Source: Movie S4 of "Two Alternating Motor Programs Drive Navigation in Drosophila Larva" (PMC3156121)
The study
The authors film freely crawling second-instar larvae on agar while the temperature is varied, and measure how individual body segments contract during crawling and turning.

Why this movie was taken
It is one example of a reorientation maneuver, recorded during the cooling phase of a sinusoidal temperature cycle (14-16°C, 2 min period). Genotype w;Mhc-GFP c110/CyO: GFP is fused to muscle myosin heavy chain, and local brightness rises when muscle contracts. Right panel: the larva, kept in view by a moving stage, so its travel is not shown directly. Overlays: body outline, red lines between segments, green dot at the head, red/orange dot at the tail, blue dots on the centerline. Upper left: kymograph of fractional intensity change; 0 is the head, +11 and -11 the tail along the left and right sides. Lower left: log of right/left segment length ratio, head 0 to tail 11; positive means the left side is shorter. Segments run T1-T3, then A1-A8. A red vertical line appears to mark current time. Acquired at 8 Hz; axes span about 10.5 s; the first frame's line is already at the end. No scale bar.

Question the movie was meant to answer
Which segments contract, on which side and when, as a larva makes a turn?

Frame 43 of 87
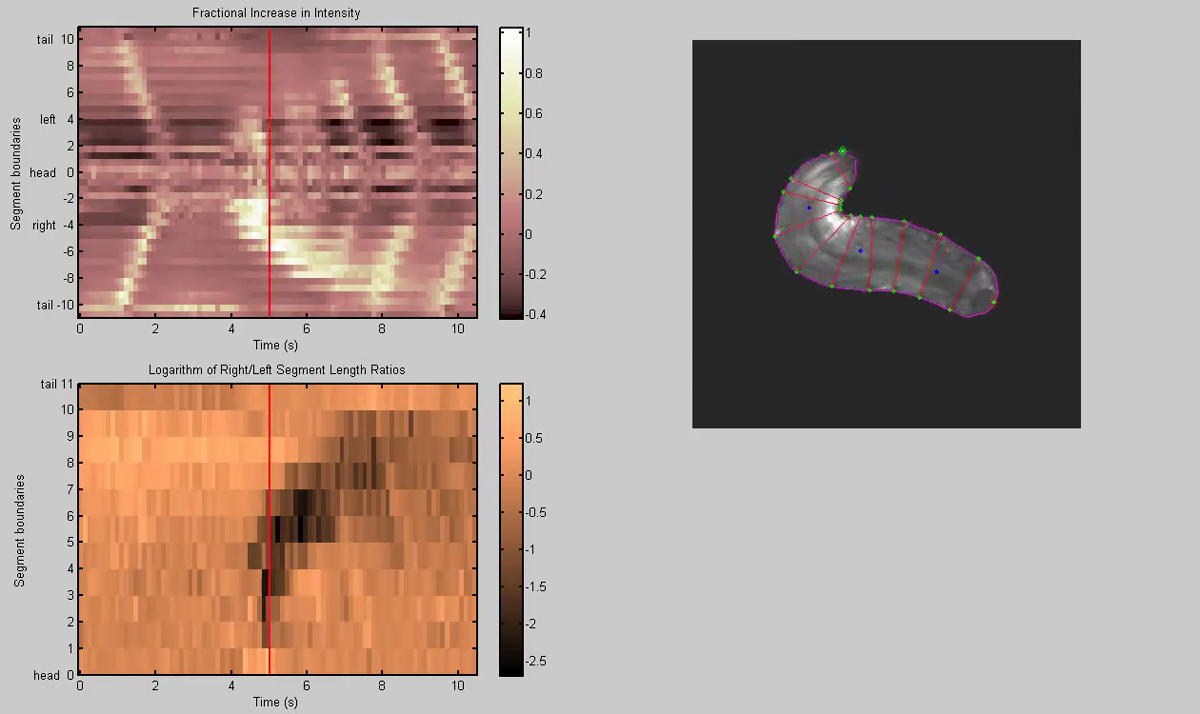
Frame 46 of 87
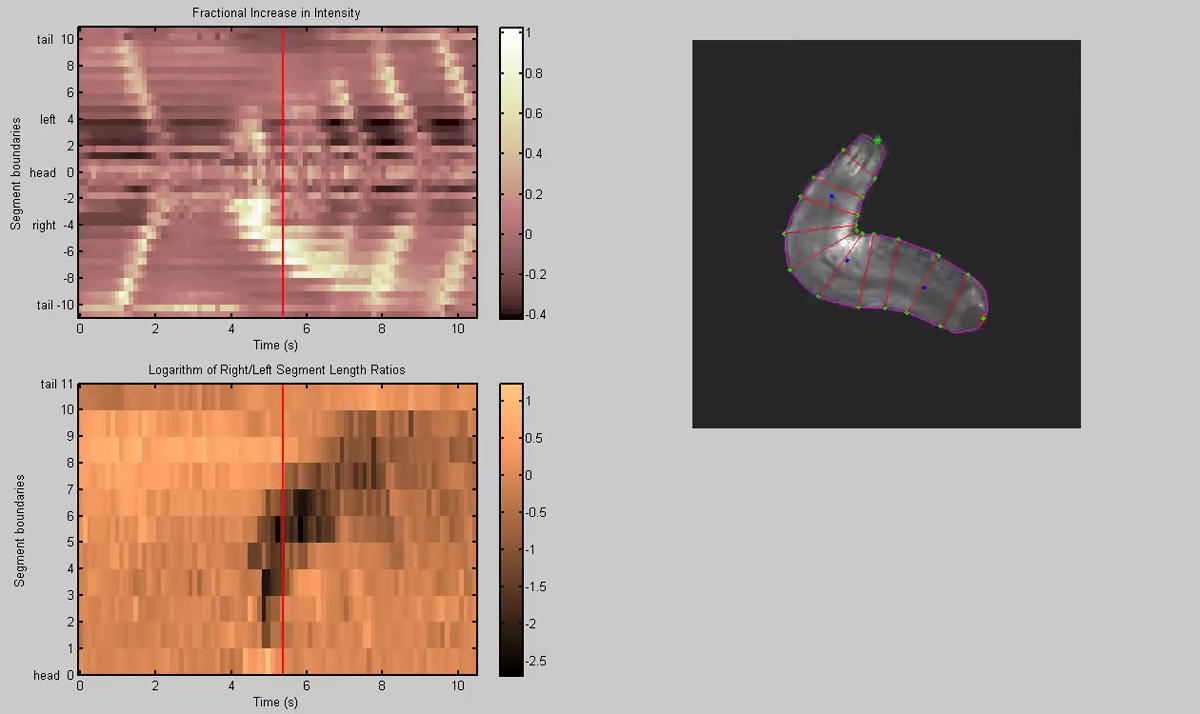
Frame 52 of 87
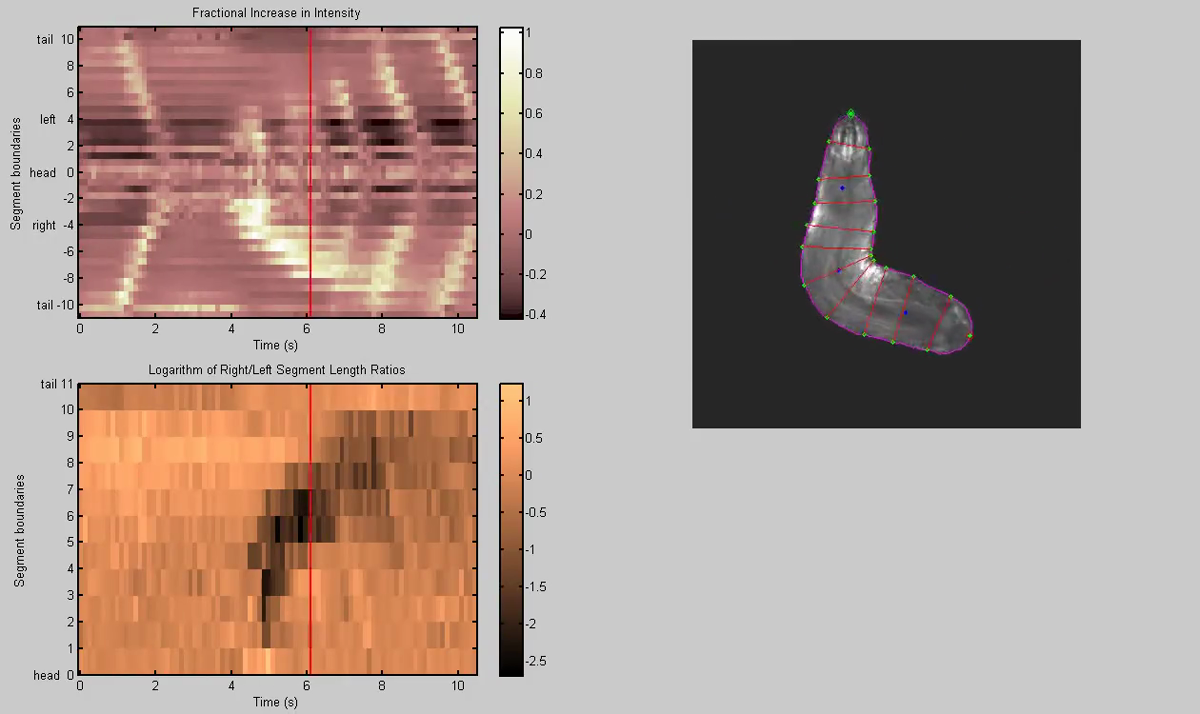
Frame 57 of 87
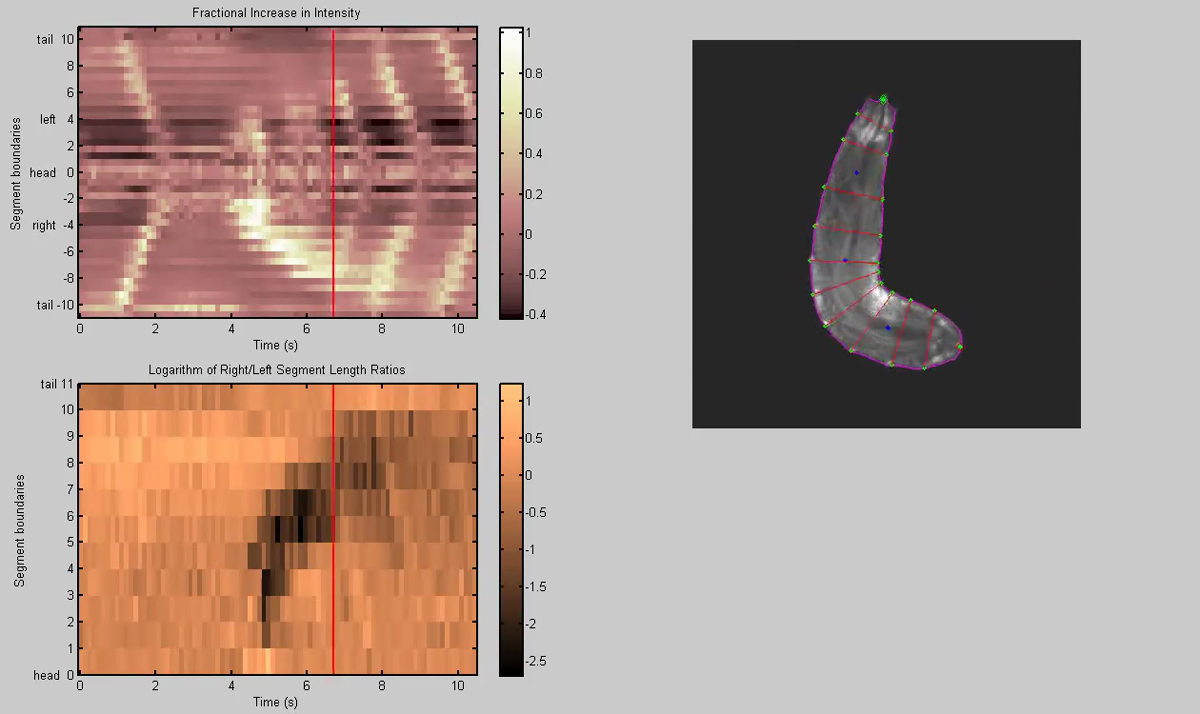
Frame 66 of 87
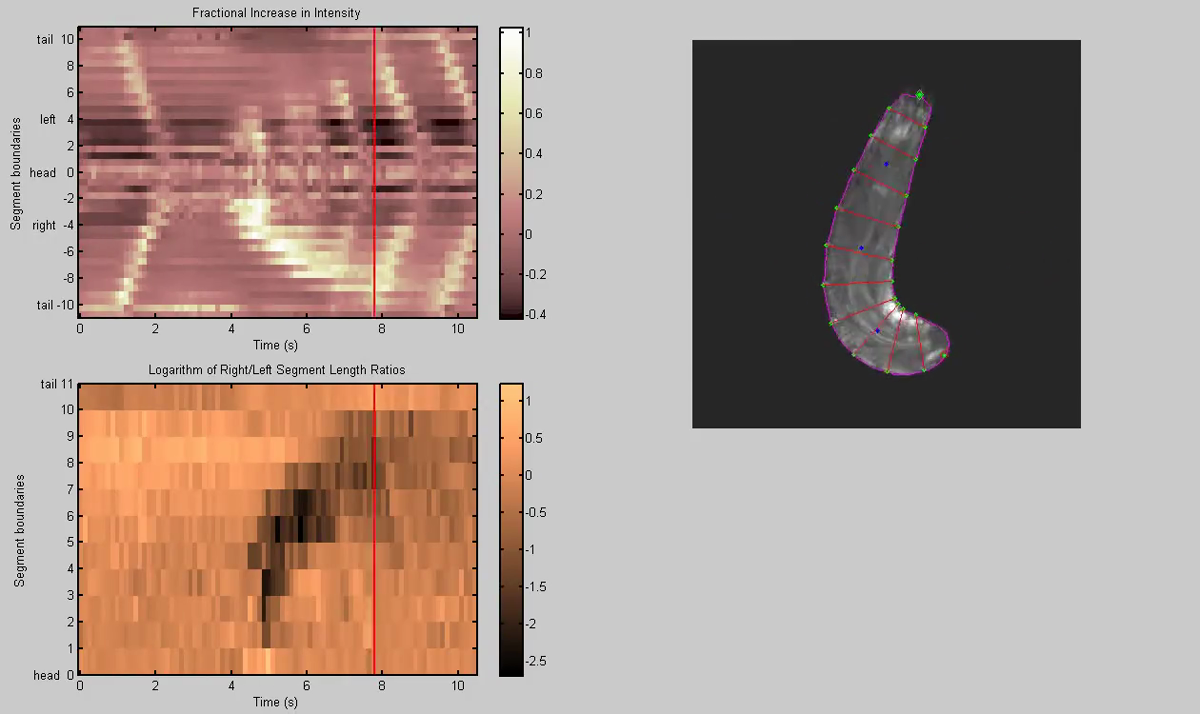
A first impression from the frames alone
Tailward travel of the bend may be the body being fed around a corner that stays fixed on the agar. The frames show the straight front growing from the thorax alone to T1-A4 while the part behind the bend shrinks, with no full stride in this period. The rows around A3-A4 in the length-ratio plot release rather abruptly near 6.6-6.7 s, as the partial headward wave begins there. If each partial stride pulls a few segments through a corner held at one place, the apparent tailward wave is partly kinematic. The moving stage hides ground position, so this is inference.

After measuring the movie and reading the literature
Larval body threads around its own bend
After a fly larva swings its head sideways, the sharp bend passes back along its body (5 of 5 head sweeps in four movies), which the paper already describes as the body being pulled around the original pivot; whether that corner stays fixed on the ground cannot be tested here because every frame was re-centred on the animal.

Two limits come first. Whether the bend stays at one place on the agar could not be tested in any of the five movies, and the test of whether it advances in step with partial strides did not support the idea: one of eight tests was nominally significant and seven were not.

What is seen is clear. After the large rightward sweep in Movie S4 the bend moves back along the body, from about boundary 3.7 to 5.9 at frames 48-50 and 7.8 at frames 64-66, measured from the authors' own hand-marked boundaries. The part ahead grows from 92 to 238 px and the part behind shrinks from 201 to 85 px. The same exchange occurs in 5 of 5 head sweeps in the four turning movies. In S4 no wave starts at the tail during this period, by eye in the kymograph, and the A3-region segment relaxes about when a partial wave runs forward at 6.6-7.1 s. That timing is one event.

Some measurements sit badly with simple corner-feeding. Just over half of the travel takes about one second, before the clear partial wave, while the squeezed anterior body is re-extending. Anchoring frames on the largest co-moving set of points puts the bend 50-63 px tailward over the ground in all five general variants. I do not rely on that: it recovers 78-90 px in straight crawling where about 194 is expected, and a body sliding round a fixed corner has the same shapes as one unrolling from a planted rear.

The ground frame is lost for a reason beyond the moving stage. The panel is re-centred on the animal's bounding box, whose centre has SD under 1 px while the centre of mass has SD about 12 px, and the background has no texture. Recorded stage positions plus crop offsets would settle it.

The source paper already gives this interpretation for this very movie: 'gradually pulling body segments around the original pivot point'. Figure 7 draws the tailward progression, and Figures 5, 6, 8 and 9 generalise it. In the figures I opened it does not plot the pivot on the ground. Later substrate-force work reports changed posterior contact before head sweeps, which bears on anchoring without answering this.

Verdict: a real pattern and a sensible reading, already stated in the source. The cause and the fixed corner remain untested here.

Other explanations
(1) Rear planted early, bend really moving tailward over the ground as the anterior body re-extends and unrolls. For: anchoring each frame pair on the largest co-moving group gave bend movement of 50-63 px and tail movement of 33-46 px over frames 46-66 in 5 of 5 variants using general point sets; a sixth, tied to the rear by design, gave 81 and 15 px. All six go against a fixed corner, but I do not rely on them: a body sliding round a fixed corner and one unrolling from a planted rear have the same shapes, so the choice of anchor assumes the answer, and the method recovers 78-90 px in straight-crawl S1 where about 194 px is expected from four waves x 0.13 body length (four waves). About 0.3. (2) Active one-sided contraction travelling tailward without transport. For: the inner-side bright band itself moves tailward. Against: front/rear length exchange and forward bilateral waves; but passive shortening also brightens muscle, and an inextensible body unrolling gives the same exchange, so this is not excluded. About 0.12. (3) Landmark or display artefact: raw images show the same change and it recurs in 5 of 5 sweeps. Under 0.02.

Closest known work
Nearest: PMC3156121 (opened, the source): same movie, same tailward progression, same proposed mechanism. Left over: only an untested point, the pivot's ground position. PMC11265794 (passages opened): substrate-force mapping; posterior contact increases 0.5-1 s before a head sweep and returns to resting profile after the mouth hooks replant; no fixed corner after the sweep in passages read. PMC6636753 (passages opened): mechanical model of crawling and bending with sliding friction; no corner-feeding result in passages read. PMC4446794 (passages opened): asymmetric thoracic activity generates turns; different question. PMC10663368 (abstract only): millipede bend passed front to back, a legged analogue.

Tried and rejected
Ground reconstruction by largest co-moving landmark set: fails the S1 control and is circular for two rigid legs; its output went against a fixed corner. Background-texture tracking: background flat. Stage motion from centre-of-mass feedback: weak, inconsistent correlations, explained by bounding-box re-centring. Step-timing: 1 of 8 tests nominal, 7 null. S1 as a null for the bend index: too little bend, index drifts in both directions. Three earlier landmark-ordering attempts failed and were replaced.

